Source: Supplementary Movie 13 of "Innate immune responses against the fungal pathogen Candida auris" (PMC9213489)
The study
The authors compare how innate immune cells respond to two human fungal pathogens, Candida auris (strain BJCA001) and Candida albicans (strain SC5314), in cell culture and in mice.

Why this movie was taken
It is one of a set in which live Candida yeast are added to phagocytes just before imaging, at about one yeast per phagocyte. Here the phagocytes are human monocyte-derived macrophages, grown from blood cells for 7 days. The supplement lists this movie as C. auris and the next one as C. albicans, but the fungal cells in this file look more like C. albicans, so the two files may be swapped; treat the species as unsure. Single panel, greyscale transmitted light; no fluorescent marker is mentioned or visible. One image per minute for about 1 h; the printed clock (read as hours:minutes) runs from 00:00 to 00:59. Scale bar 10 µm.

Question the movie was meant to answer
How do the human macrophages and the fungal cells interact during the first hour together, and are fungal cells taken up, when and by which macrophages?

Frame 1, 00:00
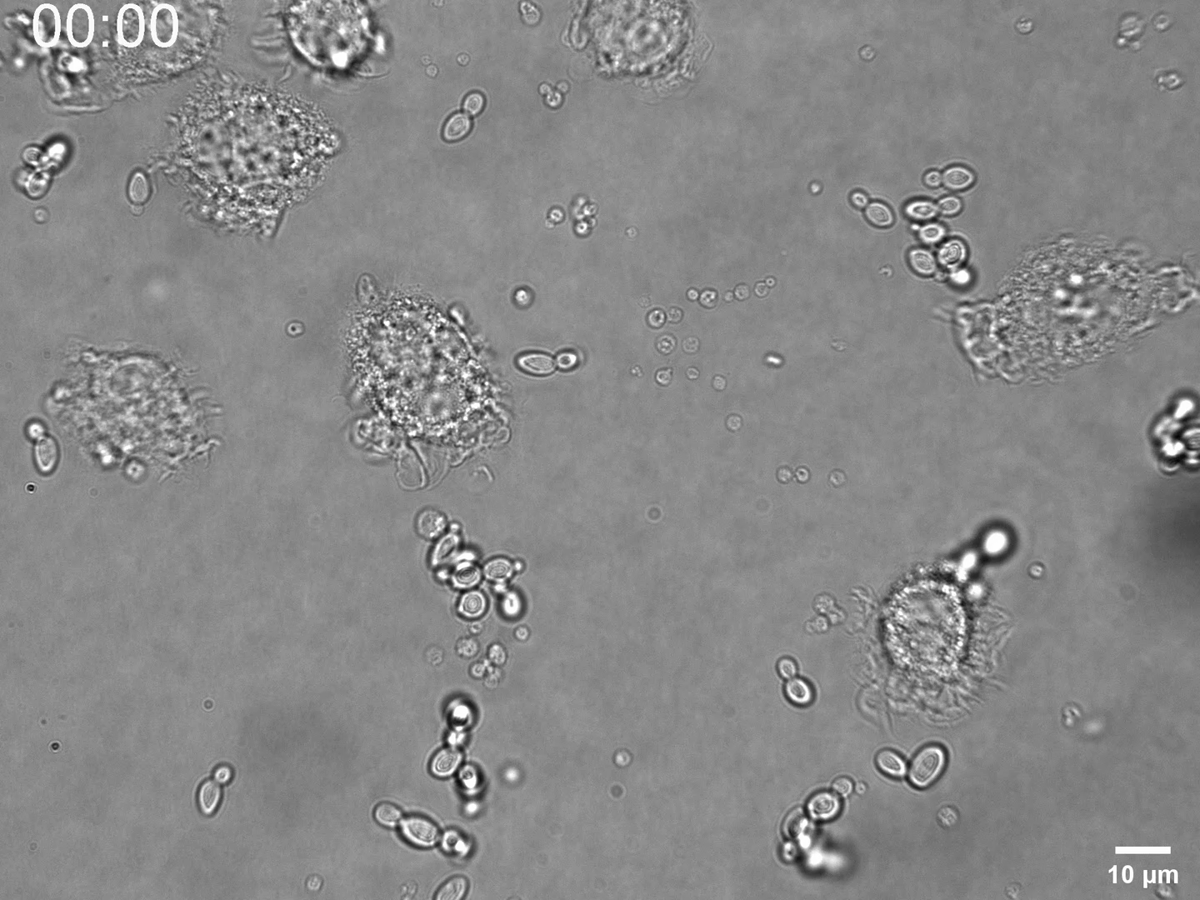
Human monocyte-derived macrophages are meeting live Candida yeast, and the film asks which macrophages capture and engulf them in the first hour. Known from other work, macrophages probe with actin-driven ruffles and filopodia. Receptors such as Dectin-1 and the mannose receptor bind glucan and mannan in the fungal wall, then actin pushes a membrane cup around the yeast and seals it into a phagosome. Outer mannan can hide the glucan and slow this recognition.

At this first time point the macrophages are already spread on the substrate, each about 25–30 µm wide, with granular, vesicle-filled bodies and ruffled or fringed margins that suggest active surface probing. The fungi are oval yeast about 5–7 µm long, many carrying buds and some in small clusters, so they were probably growing when added. No germ tubes are evident, so shape does not yet settle the species. The smaller round bodies, about 3 µm, may be debris or platelets.

Most yeast lie free. A few sit at macrophage edges, including a cluster above the focal plane beside the macrophage in the close-up, which may be attached or merely resting there. I see no clearly internalised yeast, though the granular cytoplasm could hide one.

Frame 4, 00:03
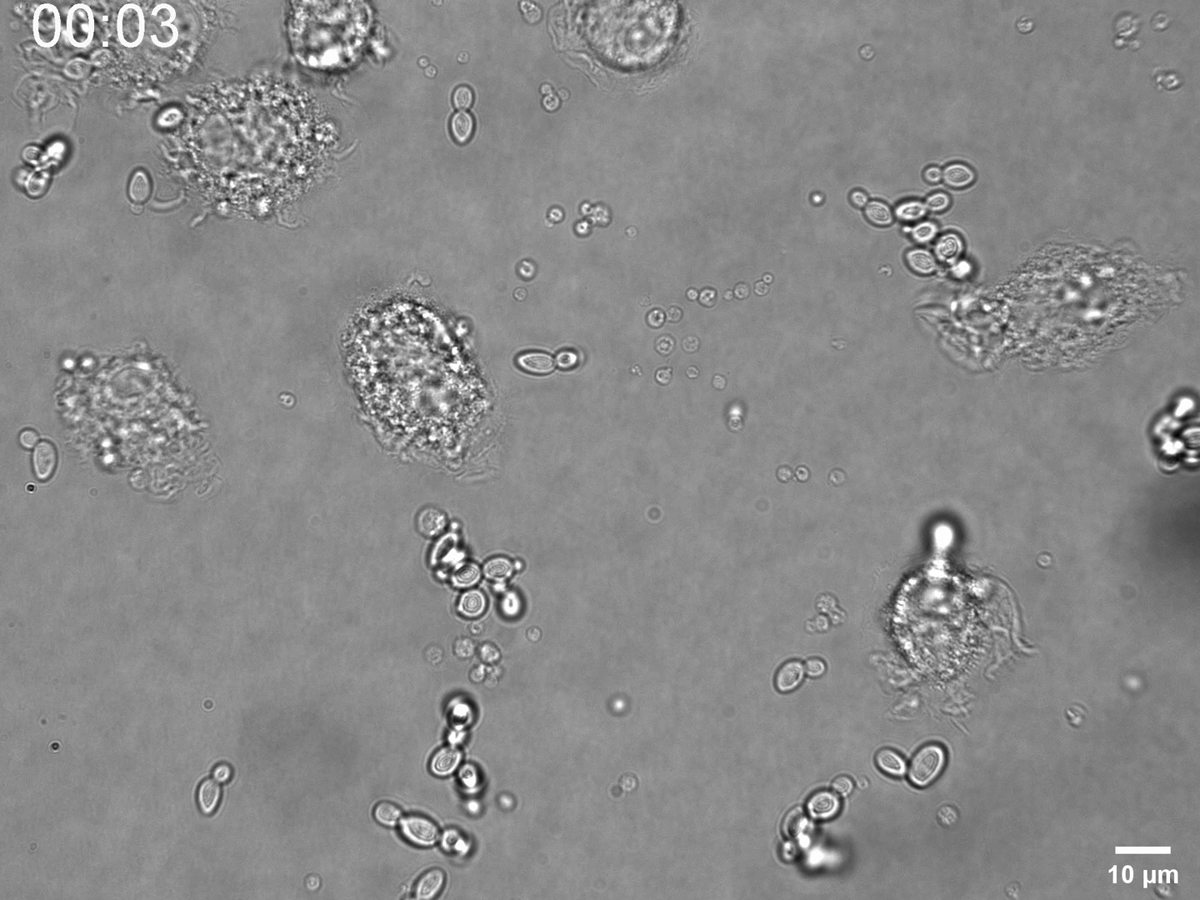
The macrophages are rebuilding their actin-rich margins minute by minute, and at least one now appears to hold its yeast. Beside the lower macrophage, the raised cluster swings from the flank to the top of the cell and stays with it. Its nearer members come to overlap the cell body while the outermost remains out of focus above. This favours attachment over the mere resting I left open earlier. The macrophage is probably drawing the chain inward by receptor-linked actin and myosin pull, but an overlap seen from above cannot show a sealed phagosome. Its fringe shrinks, then a broad ruffle unfolds on the far side, so probing is not confined to the contact.

The macrophage near the large yeast group pushes a ruffled front about 7 µm, reaching just beneath the lowest yeast, as its tail shortens. This is directed protrusion, though chemotaxis is only a guess. A yeast also sinks from suspension onto the margin of the upper-left macrophage, so settling creates contacts too. The central macrophage withdraws its large ruffles without touching yeast.

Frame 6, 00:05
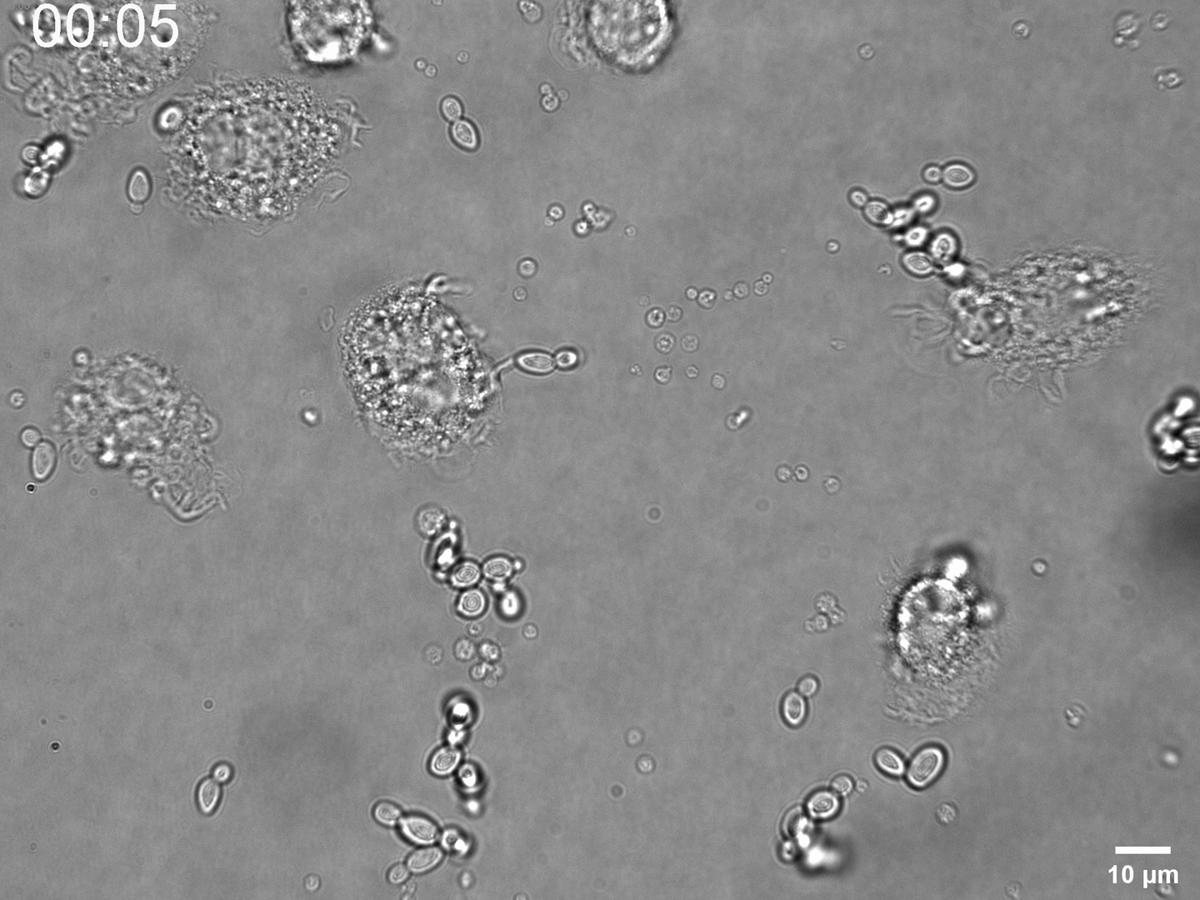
The macrophages are moving from general probing to local contact with yeast, and the corner one has probably made the first uptake. A budded pair among its ruffles is still clearly outlined at 00:03; by 00:05 one of these yeast has been drawn a few micrometres inward and lies as a softened oval in granular cytoplasm, though sealing cannot be seen. The central macrophage, which had touched no yeast, now reaches out with a thin, straight process about 5 µm long that meets the near pole of the budded pair beside it. The process appears within the last minute, fast enough for actin-driven filopodial growth. The yeast has not moved, so this is touch, not yet capture; whether a soluble cue guided it or the probe landed by chance is unclear.

The lower macrophage withdraws its broad side ruffle and becomes more compact, while the outermost, out-of-focus yeast moves several micrometres closer to the body. This strengthens the case for attachment and inward pulling, probably by actomyosin, but closure of a phagosome remains unproven.

The macrophage beside the large group keeps its front against the lowest yeast, sends out fine processes and shortens its tail. Some yeast farther up the chain tilt out of focus, perhaps tugged through that contact. The upper-left macrophage keeps its marginal yeast, still without clear uptake.

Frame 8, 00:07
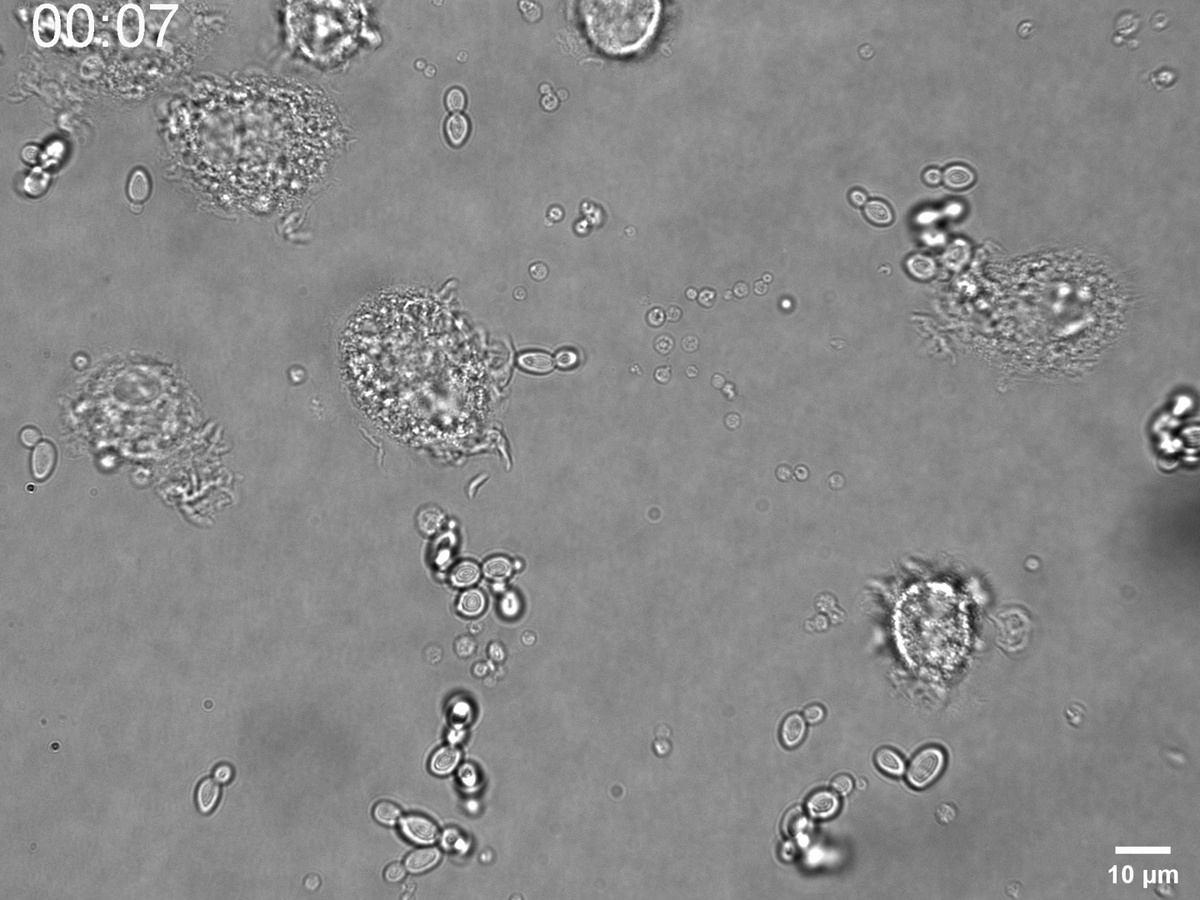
The macrophages are turning touch into capture, and the upper-left one has probably taken up its marginal yeast, soon after the corner macrophage drew in its own. That yeast kept a bright, refractile outline at the cell margin until 00:06, but by 00:07 the outline has faded into the granular edge, as expected when a membrane closes around it. This is about five minutes after it settled; it could instead have slipped above or beneath the cell, so a sealed phagosome is not certain.

The macrophage at the large group advances over the lowest member, and its membrane now borders the next yeast. Several yeast shift a few micrometres toward the cell while a budded pair stays behind, separated from them. This supports the pulling suspected earlier, probably actin-driven wrapping plus myosin tension.

The central macrophage replaces its thin process with a broader ruffle against the yeast's pole, perhaps an early cup, but the yeast has not moved. The lower macrophage retracts its skirt, and its raised yeast are no longer distinct; whether they are inside or overlain is unclear.

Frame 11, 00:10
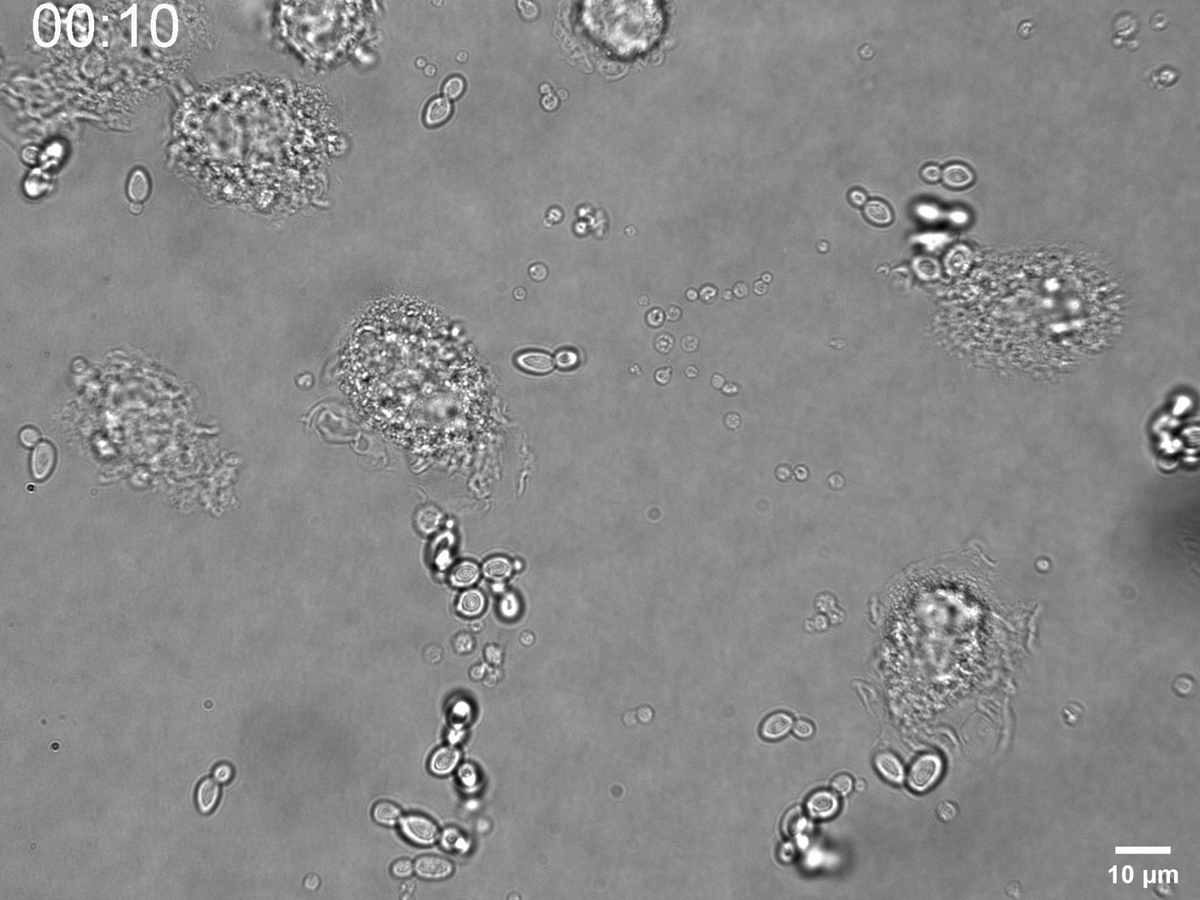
The lower macrophage switches from contracting to spreading, and its new front reaches a second target. From 00:08 it unfolds ruffled membrane on its near and far sides, and by 00:10 thin lamellae surround the body, the leading one touching the V-shaped yeast pair. Probably Arp2/3-driven actin growth now outweighs myosin contraction. Its earlier yeast have not reappeared outside, which fits uptake without proving it.

The central macrophage lets its target go: by 00:09 its ruffle has left the unmoved budded pair, so what I called a possible early cup was only unproductive probing. It ruffles instead near the yeast cluster below, without clear capture.

The macrophage at the large group withdraws its side ruffle. The lowest yeast's bright patch fades into its granular edge, consistent with engulfment, but two neighbours keep sharp outlines and are probably held, not internalised. Other free budded pairs rotate, as expected of untethered yeast, and still show no germ tubes.

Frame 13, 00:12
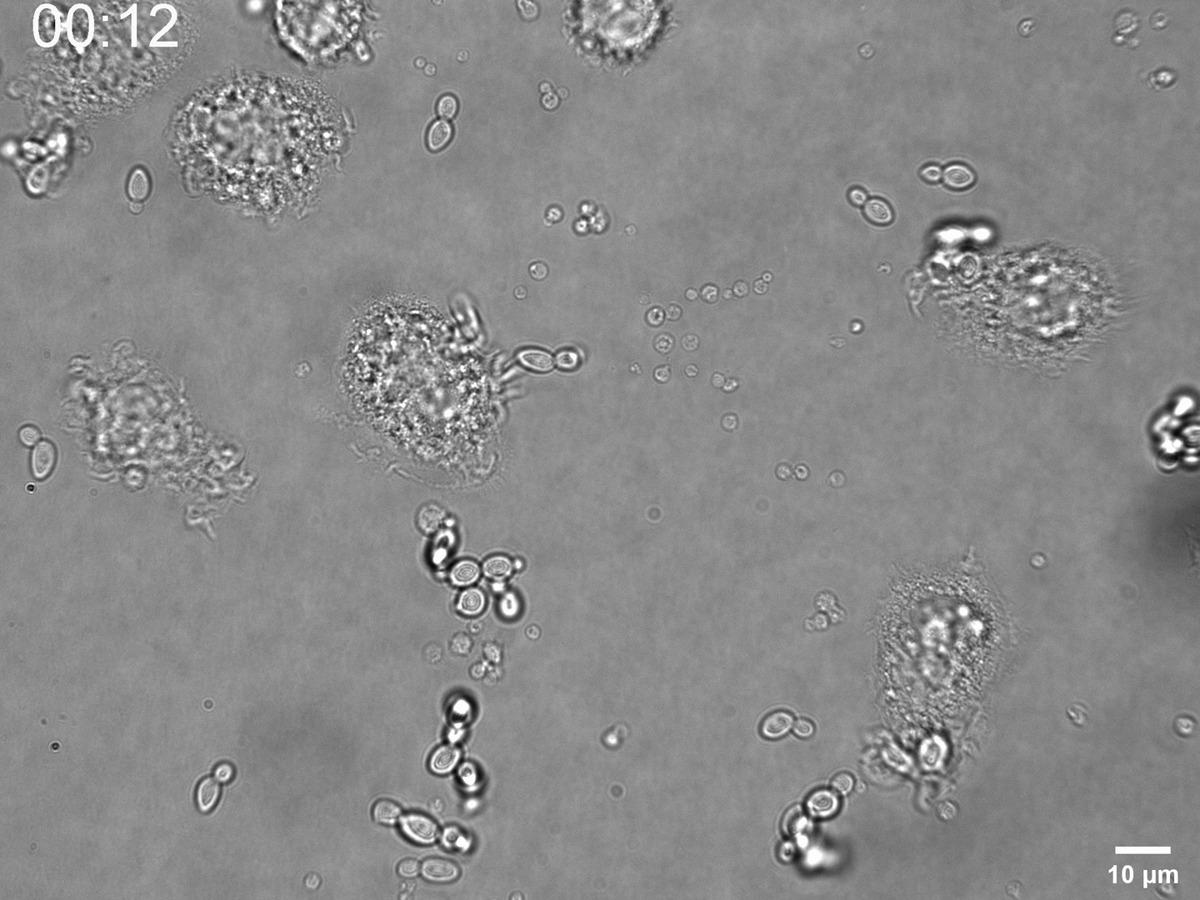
The lower macrophage goes from touching the V-shaped yeast pair to wrapping it within about two minutes. At 00:11 ruffled membrane folds over one yeast, and by 00:12 it surrounds both, which sit a few micrometres closer to the body. The cell's side lamellae shrink meanwhile, so actin and membrane are probably being concentrated at the contact, where receptor signalling drives a cup. Both yeast still show distinct outlines, so this is engulfment under way, not a proven sealed phagosome.

The macrophage at the large group curls a ruffle around its two held yeast and draws in the raised pair by about 5 µm. Nearby free pairs barely move, so this is traction rather than drift. In the upper-left macrophage, an oval outline becomes clear at 00:10–00:11 beside the nucleus, about 6 µm inward from where its yeast was last sharp; this supports uptake at 00:07.

The central macrophage returns to its budded pair, sending several finger-like processes to the same pole, though the yeast stays put. The corner macrophage also spreads ruffles over its marginal cluster.

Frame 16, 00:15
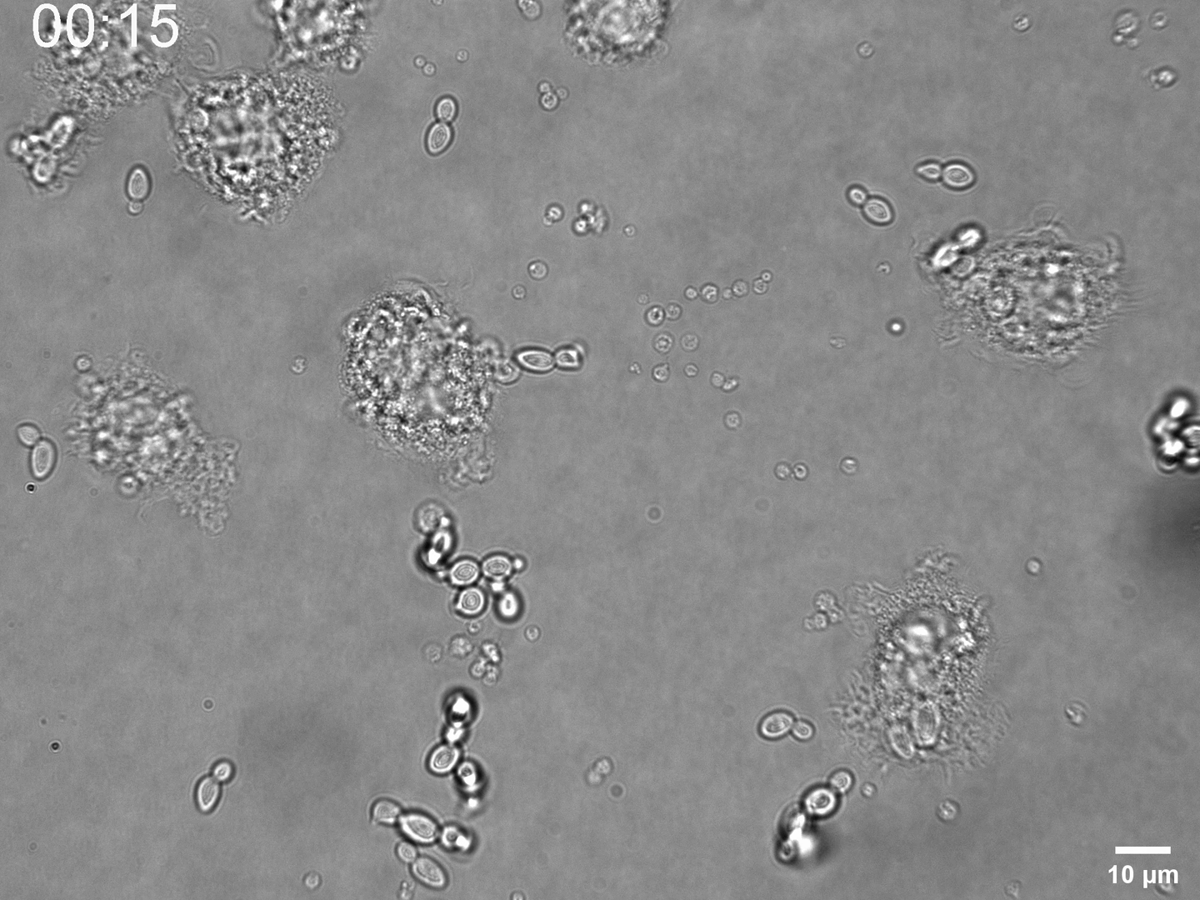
The lower macrophage is now completing its capture of the V-shaped yeast pair. It draws both yeast about 3–5 µm further in, so they lie within its granular body, and their sharp bright rims soften as cytoplasm surrounds them. New ruffles spread along its flanks, probably as membrane and actin are freed from a closing cup. This is strong evidence of uptake, though sealing remains unproven.

The macrophage at the large group carries one held yeast about 8 µm from its edge toward the nucleus, mostly between 00:13 and 00:14. Such inward movement fits an internalised yeast carried by actin flow or microtubule motors. It takes yeast one by one: another stays at the margin while the raised pair is pulled down against it. A looping ruffle appears at 00:14 and flattens within a minute.

The central macrophage replaces its fingers with a rounded lobe against the same pole, but its yeast stays put, so contact still has not become uptake.

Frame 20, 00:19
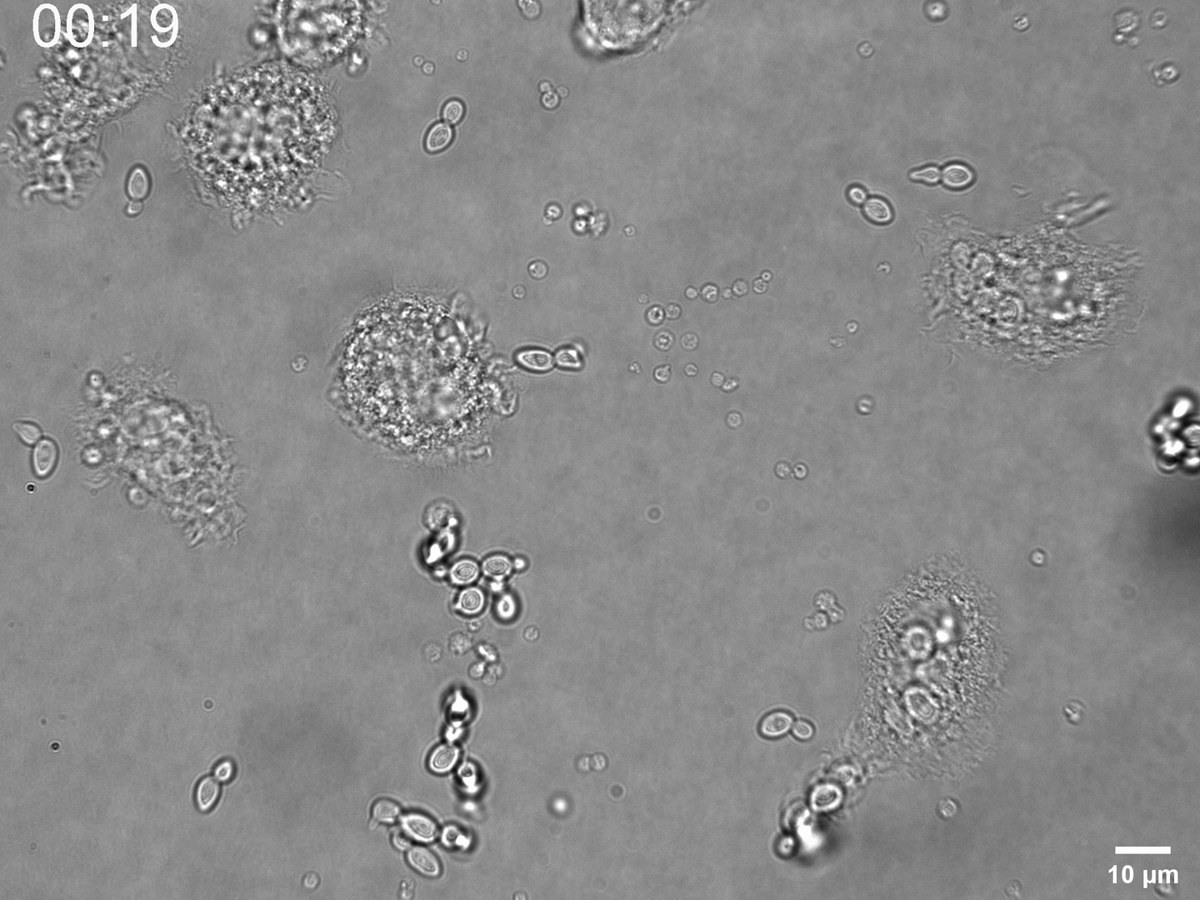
The macrophages move from single captures to clearing clusters. The macrophage at the large group takes in its raised pair between 00:15 and 00:17: the bright, out-of-focus yeast drop to the cell's level, lose their sharp outlines and join the earlier cargo as several rounded profiles in the granular cytoplasm. The cell also spreads, so uptake has not exhausted its membrane supply. The corner macrophage folds ruffles over its marginal cluster in the same minutes, hiding the yeast, though sealing is unproven.

The lower macrophage reaches for more prey while its V-shaped pair stays inside. Fine processes extend toward the raised chain at 00:16, then thicken into a membrane bridge that covers the nearest yeast by 00:19. A clear round profile deeper in its body is probably one of its earlier captures.

The central macrophage still ruffles at its unmoved target. The free yeast meanwhile begin polarised growth. The bud of the pair above the macrophage at the large group narrows to a point and lengthens by about 1 µm, while a yeast in the cluster at the bottom has put out a slender tube roughly 2 µm long. Growth from an unmoved cell cannot be rotation, so these look like emerging germ tubes.

